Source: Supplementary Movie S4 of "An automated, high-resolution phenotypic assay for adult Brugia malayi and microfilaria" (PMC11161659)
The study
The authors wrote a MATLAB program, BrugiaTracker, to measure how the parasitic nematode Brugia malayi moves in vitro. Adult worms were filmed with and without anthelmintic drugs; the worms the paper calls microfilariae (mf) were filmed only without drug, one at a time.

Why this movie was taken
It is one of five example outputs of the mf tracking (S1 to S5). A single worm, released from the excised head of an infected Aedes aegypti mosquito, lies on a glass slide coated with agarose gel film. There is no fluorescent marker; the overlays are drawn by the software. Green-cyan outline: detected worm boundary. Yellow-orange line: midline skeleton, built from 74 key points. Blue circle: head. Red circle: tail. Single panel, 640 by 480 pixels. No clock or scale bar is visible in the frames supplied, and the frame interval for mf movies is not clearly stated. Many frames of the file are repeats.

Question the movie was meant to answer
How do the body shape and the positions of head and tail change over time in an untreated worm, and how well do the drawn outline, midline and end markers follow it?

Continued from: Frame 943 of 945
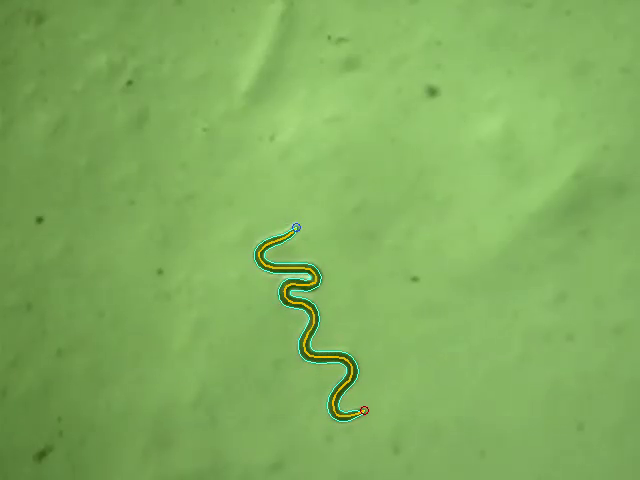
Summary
This worm, probably an infective larva, crawls by passing body-wall bends along a pressurised, elastic body. From other nematodes, cholinergic neurons probably contract one side while GABAergic neurons relax the other; no neuron or muscle is visible here. Times are frame numbers, as the frame interval is unknown.

From frame 1 to 163, new bends arise at the labelled tail, alternate in side and pass headward while the worm backs up, apart from a slight slip near 100–115. This headward travel dominates the movie, but it reverses for short spells. Bends run tailward along the body, and the rear body slides headward through them, at about 161–185, 209–233, 501–573, 617–649, 821–841 and 861–909. The tail retreats each time, yet the head gains little: about half to three quarters of a body width near 509–539 and 897–919, both soon lost.

Overall, the head ends about 16 body widths from its start in a straight line, having followed about 25 widths of winding track, in a worm some 34 widths long. The tail ends about 13 widths from its start. The ends finish about a fifth closer although the midline keeps nearly its length, so deeper bending accounts for most of the compaction. Many bends hold still on the gel while the body slides through them, suggesting grip; others drift, suggesting slip.

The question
The movie answers this well for posture, and only partly for direction. Body shape changes from a loosely bent posture (frame 1) to tightly folded loops (943), and both ends progress in the labelled tail's direction, with the retreats listed above. The outline and midline follow tight curls without shortcuts (327, 675), and the markers never swap ends. The fit is imperfect: part of the head end lies outside the outline near 415 and briefly near 811, the tail's extreme tip is probably missed at about 557–573, and the outline cuts inside a bend at 735. Consistent labelling does not prove correct labelling, because no anatomy identifies the head. Speeds and bending rates per second cannot be measured without a frame interval.

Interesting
1. The untreated worm travels almost entirely tail-first. *C. elegans* prefers continuous forward crawling with occasional short reversals (PMC5780044), so this could be unusually long reversal, perhaps avoidance or a response to the gel, or forward crawling with swapped labels. With swapped labels, the short spells of opposite bend travel would be ordinary brief reversals. In the paper's other movies, the labelled tail mostly leads in S2 but the labelled head mostly leads in S3, so the labels do not show a consistent leading end. I am sure of the direction relative to the labels, but not of the anatomy. Higher magnification could locate the mouth, oesophagus and anus.

2. The worm repeatedly draws in its leading end before pushing out again (657, then 743). Bend travel reverses during these gatherings, while the trailing end stays nearly fixed. A brief switch of motor direction is plausible, but anterior contraction pulling the rest in, or lost grip, could contribute. The pattern is clear, its cause uncertain. Original-rate recordings on gels of different stiffness could test this.

3. Trailing bends often stay fixed on the gel while bends nearer the leading end drift. The body may follow a track cut by its leading end, with local grip varying. I am moderately confident. Beads in the gel could reveal grooves and traction, and varying agarose concentration could test grip.

